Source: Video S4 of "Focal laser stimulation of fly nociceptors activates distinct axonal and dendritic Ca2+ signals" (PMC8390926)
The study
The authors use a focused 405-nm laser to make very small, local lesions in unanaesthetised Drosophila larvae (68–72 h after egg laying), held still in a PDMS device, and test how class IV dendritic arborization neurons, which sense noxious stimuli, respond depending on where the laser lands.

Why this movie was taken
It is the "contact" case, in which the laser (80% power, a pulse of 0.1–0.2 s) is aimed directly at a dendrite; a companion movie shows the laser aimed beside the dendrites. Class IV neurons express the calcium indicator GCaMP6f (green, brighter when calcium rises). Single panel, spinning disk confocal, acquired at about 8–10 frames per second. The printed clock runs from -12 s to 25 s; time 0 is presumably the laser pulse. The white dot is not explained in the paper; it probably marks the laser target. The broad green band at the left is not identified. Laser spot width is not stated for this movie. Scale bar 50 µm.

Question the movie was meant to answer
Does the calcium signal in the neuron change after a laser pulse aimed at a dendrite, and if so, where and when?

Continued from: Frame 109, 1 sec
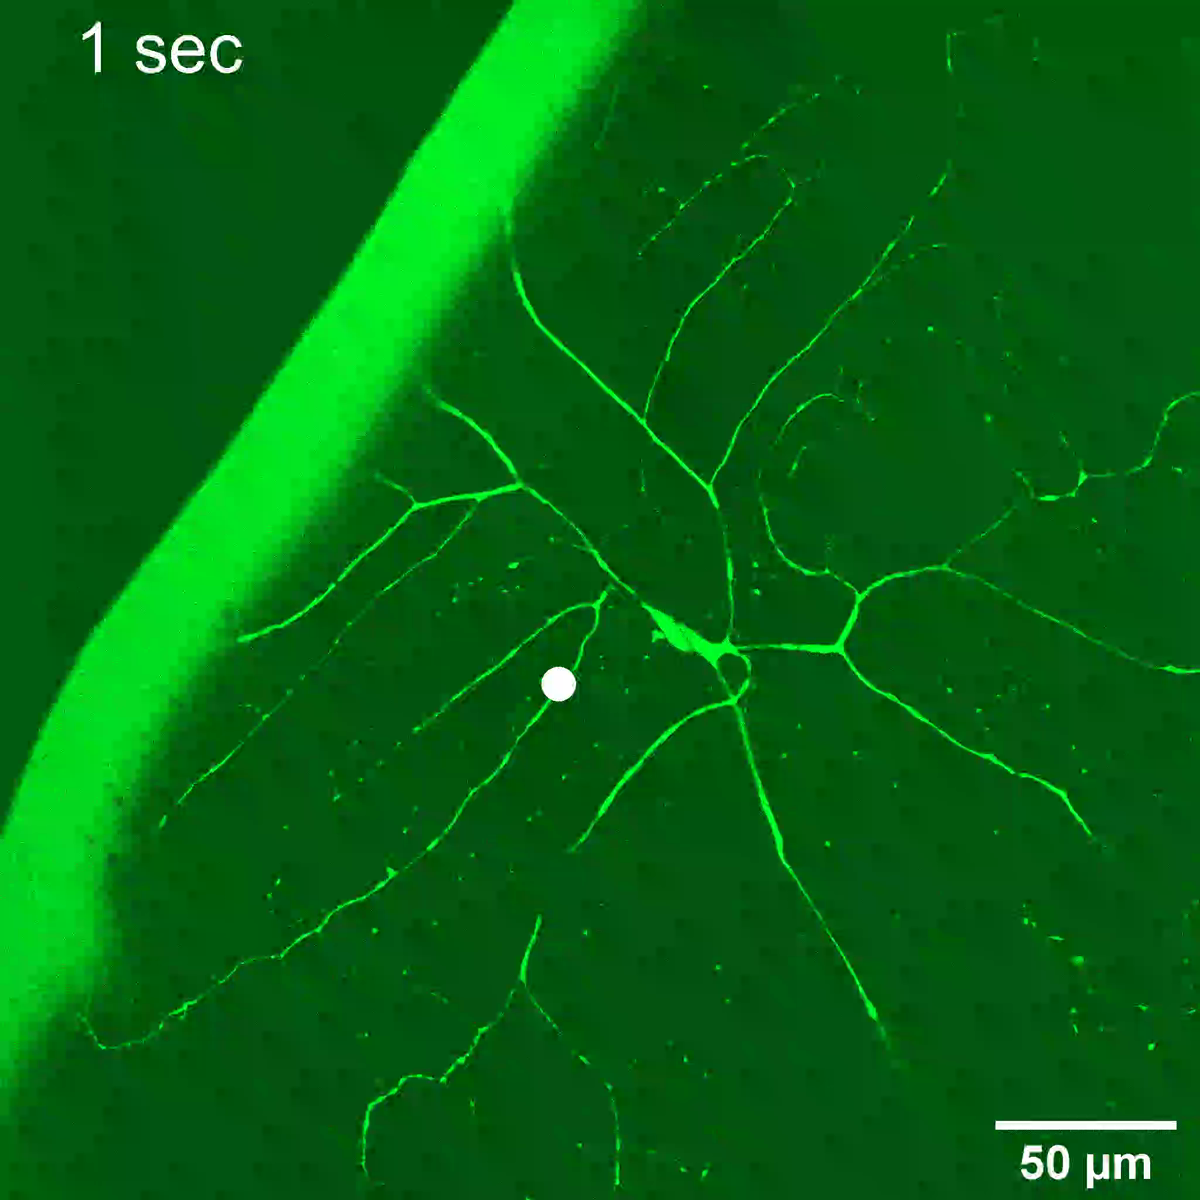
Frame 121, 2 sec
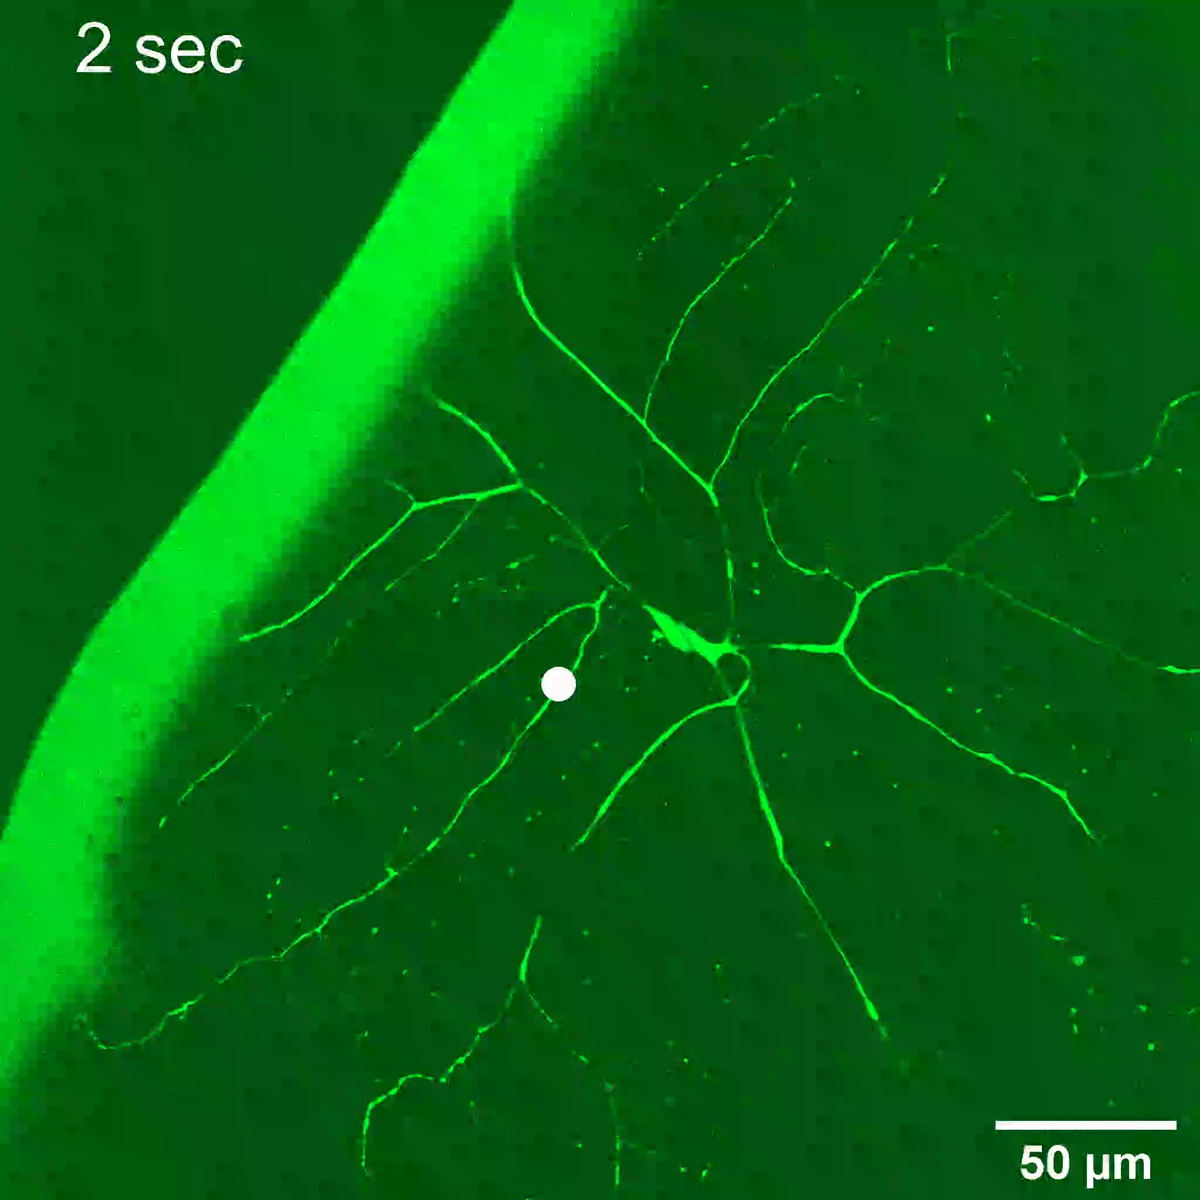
The neuron still holds most of its arbor-wide calcium rise, but the signal may be starting to fall. The soma and thick dendrite bases stay bright, while several thinner branches dim or break up, including the narrow links between the soma and its main dendrites. Thin dendrites have more membrane per volume, so pumps and exchangers could clear their calcium sooner. However, these losses appear together in one abrupt step as the background texture also changes, so a gradual decline blurred by compression, or lost image detail alone, remains possible.

The persistence also refines an earlier caveat: GCaMP6f usually decays within several tenths of a second after a brief calcium transient, so slow indicator decay alone is a less likely explanation. Continued firing, sustained channel opening or slow clearance is more probable.

The targeted branch remains traceable on both sides of the mark, without a local hotspot, swelling or fragmentation, and the neuron has not shifted, so no body-wall contraction is visible.

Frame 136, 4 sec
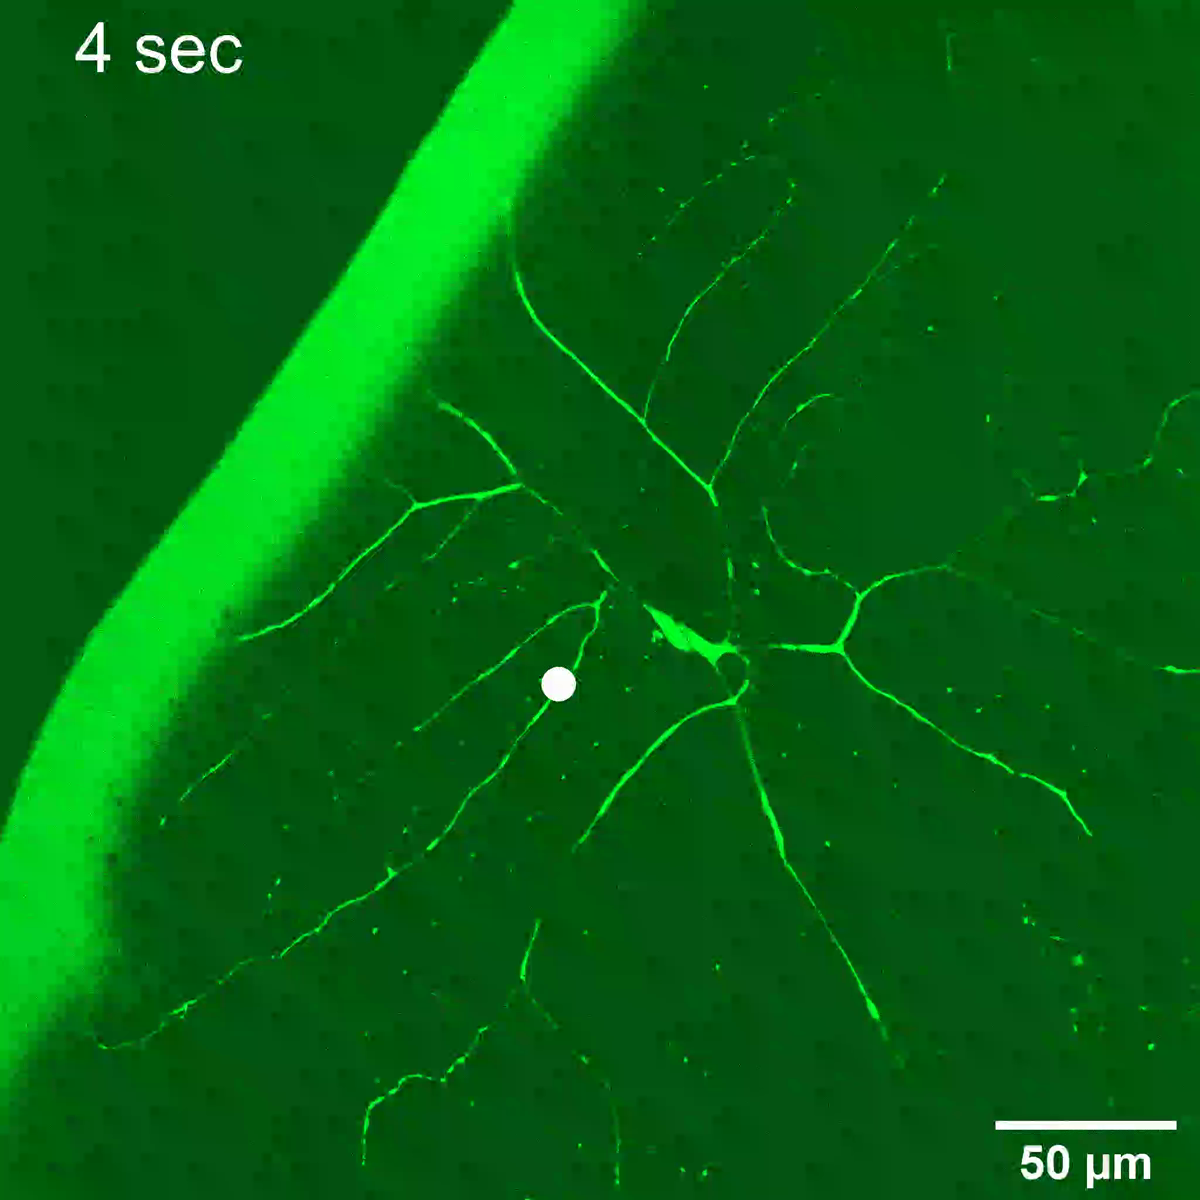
The neuron's calcium is probably starting to fall slowly, though most of the arbor remains well above rest about four seconds after the pulse. Several fine distal branches shorten or break up, and some thicker dendrites narrow slightly. The losses occur on several sides of the soma, as expected if pumps and exchangers throughout the arbor are gaining on calcium entry, but they come mainly in one late step as the background smooths, so their timing and part of their size are uncertain.

The soma stays bright, which need not mean that its calcium is constant: its display may be saturated, and its larger volume per membrane area should slow clearance. Fine branches also drop out of view sooner because they hold less indicator.

The targeted branch persists on both sides of the mark and fades no differently from uninjured ones. This gives no sign of sustained local leak or fragmentation, although degeneration after severing would usually take far longer. The arbor has not shifted, so movement is an unlikely cause.

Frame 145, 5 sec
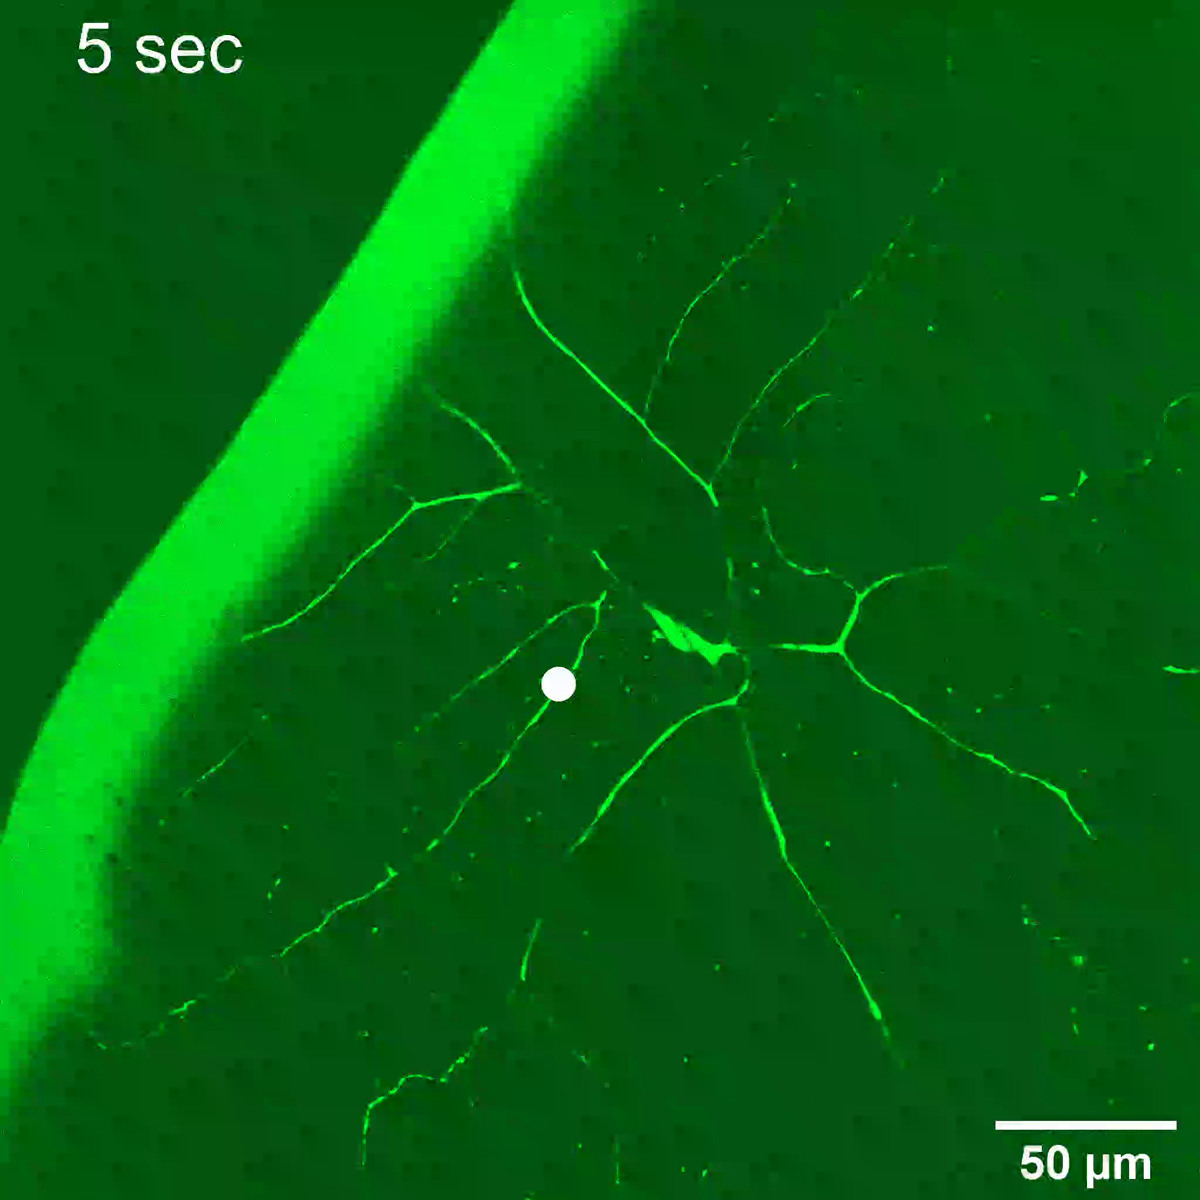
The neuron's calcium is probably continuing to fall across the arbor, with clearance by pumps and exchangers now outpacing entry. Fine distal branches on several sides of the soma dim and break up, the links from the soma to its main dendrites fade, and some thicker branches narrow slightly, while the body-edge band barely changes. These losses again come mainly in one late step, so compression probably sharpens their timing. But unlike the reversible flicker before the pulse, dimming has now added up over successive intervals, which strengthens the case for real decay.

The soma and thick dendrite bases remain bright, so recovery is incomplete; a slow decline over seconds suggests that some calcium entry or firing may persist.

The targeted branch stays visible on both sides of the mark. Its far end breaks up much as uninjured branches do, giving no sign of a sustained calcium leak or of selective degeneration. The arbor's branch points have not shifted, so movement is an unlikely cause.

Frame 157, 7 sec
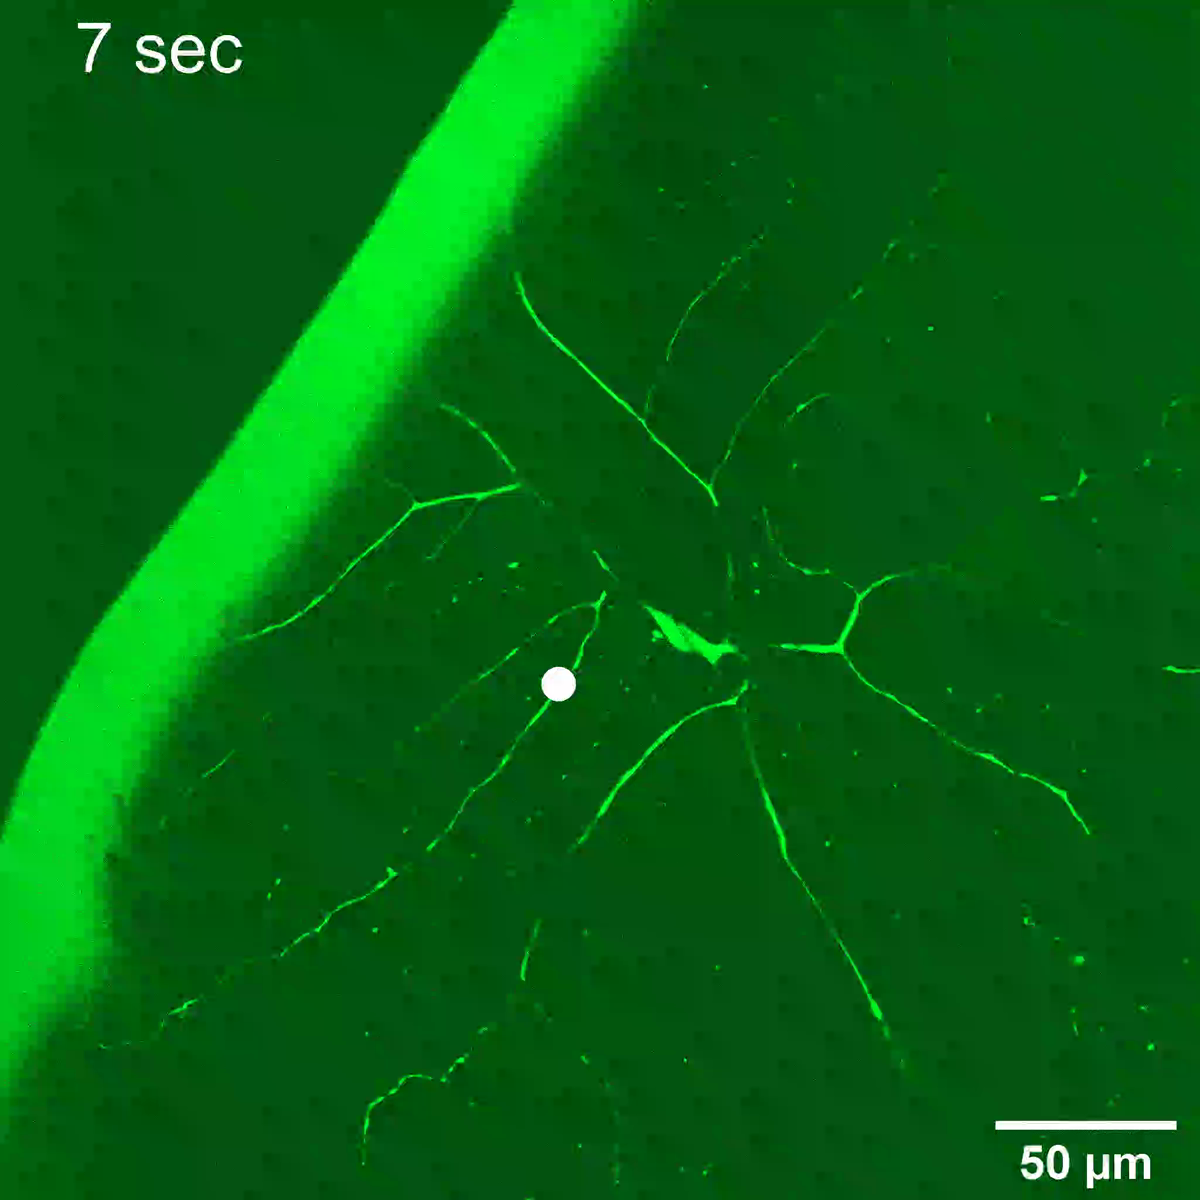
The neuron's calcium is probably still drifting back toward rest about seven seconds after the pulse, as pumps and exchangers across the arbor slowly gain on entry. The thinnest branches have lost about half of their 1-second brightness, and the short link from the soma to its lower processes fades, while the soma, thick dendrites and the probable axon stay bright. Most of the latest loss appears in one late step after more than a second of little change, so video compression again obscures the true time course.

Several tips drop out of view, but they are probably not retracting: in other work, class IV dendrite tips shrink at only 1–1.5 µm per minute (PMC12217211). More likely, falling calcium or lost image detail drops the thinnest segments below visibility. Photobleaching could contribute, but the soma and main dendrites showed no steady dimming during the baseline.

The targeted branch is still traceable on both sides of the mark, without beading or swelling. Just beyond the mark it keeps about four-fifths of its 1-second brightness, while its sibling from the same fork keeps less than half. Thicker uninjured dendrites hold up as well as it does, so this is only a first hint that the injured branch recovers differently.

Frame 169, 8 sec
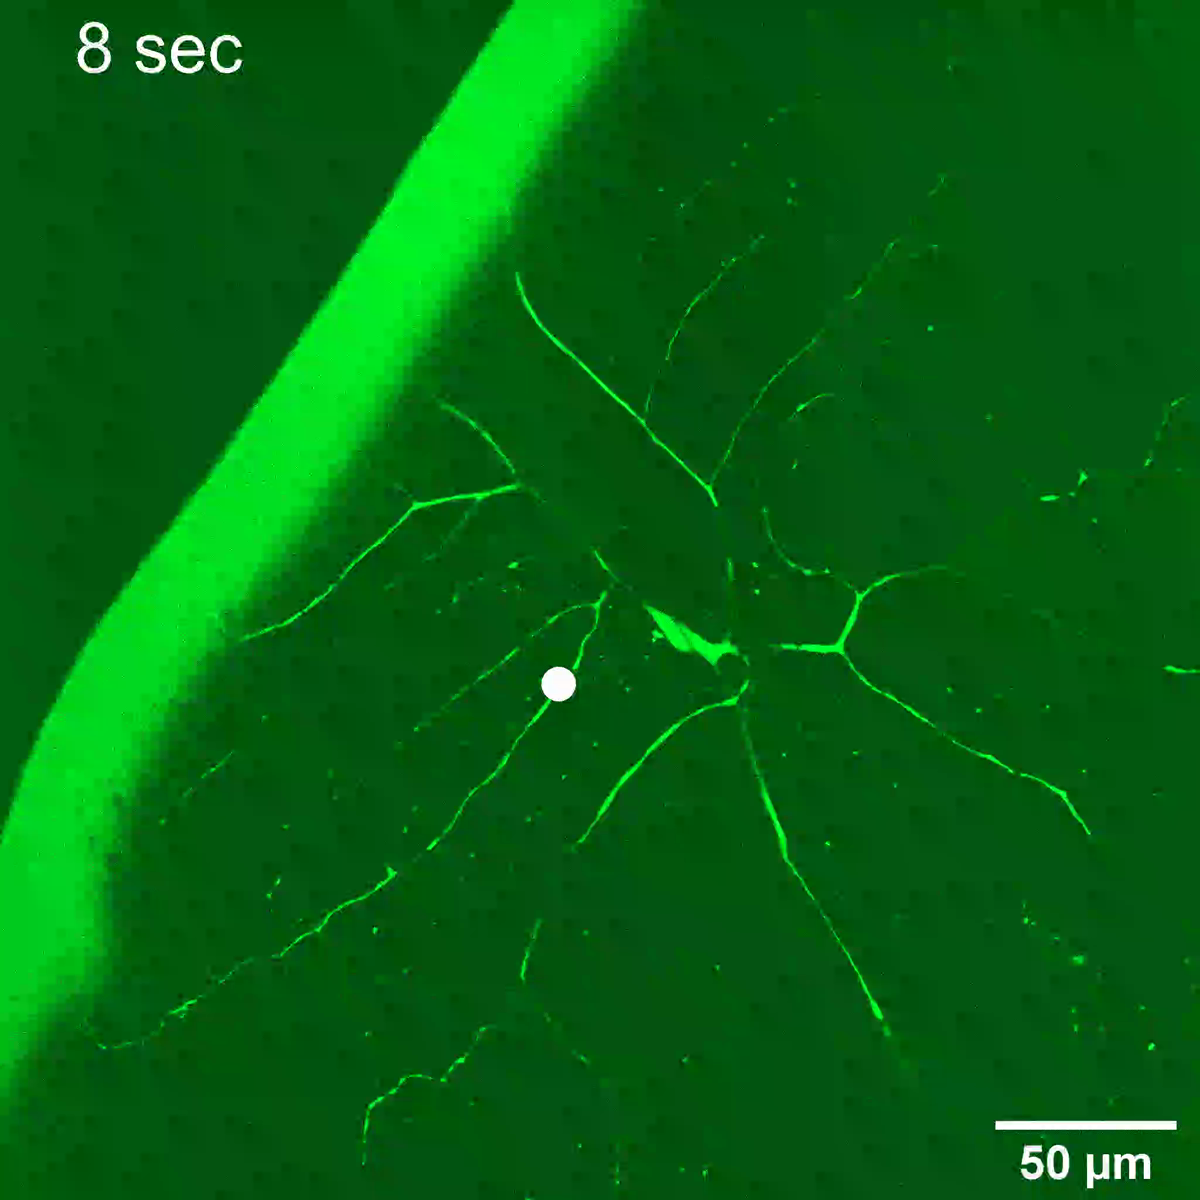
The neuron shows no clear further fall in calcium over this second: the soma and thick dendrites keep nearly the same brightness, so calcium entry and clearance are probably close to balance or the decline is too slow to see. Several fine branches and the link from the soma to its lower processes reappear together in one late step as background texture returns, which points to recovered image detail rather than a second calcium rise in those parts.

The targeted branch may be an exception. Beyond the mark it regains roughly 10–20% of its 1-second brightness, most of it toward the far end, whereas uninjured dendrites regain less than 10%. Calcium may be entering or spreading along the injured branch again, but one step of this size is close to the image flicker.

The branch is again traceable to roughly 160 µm beyond the mark, without beading or swelling. Its distal part has therefore not visibly fragmented by eight seconds, although a narrow cut hidden under the mark remains possible.

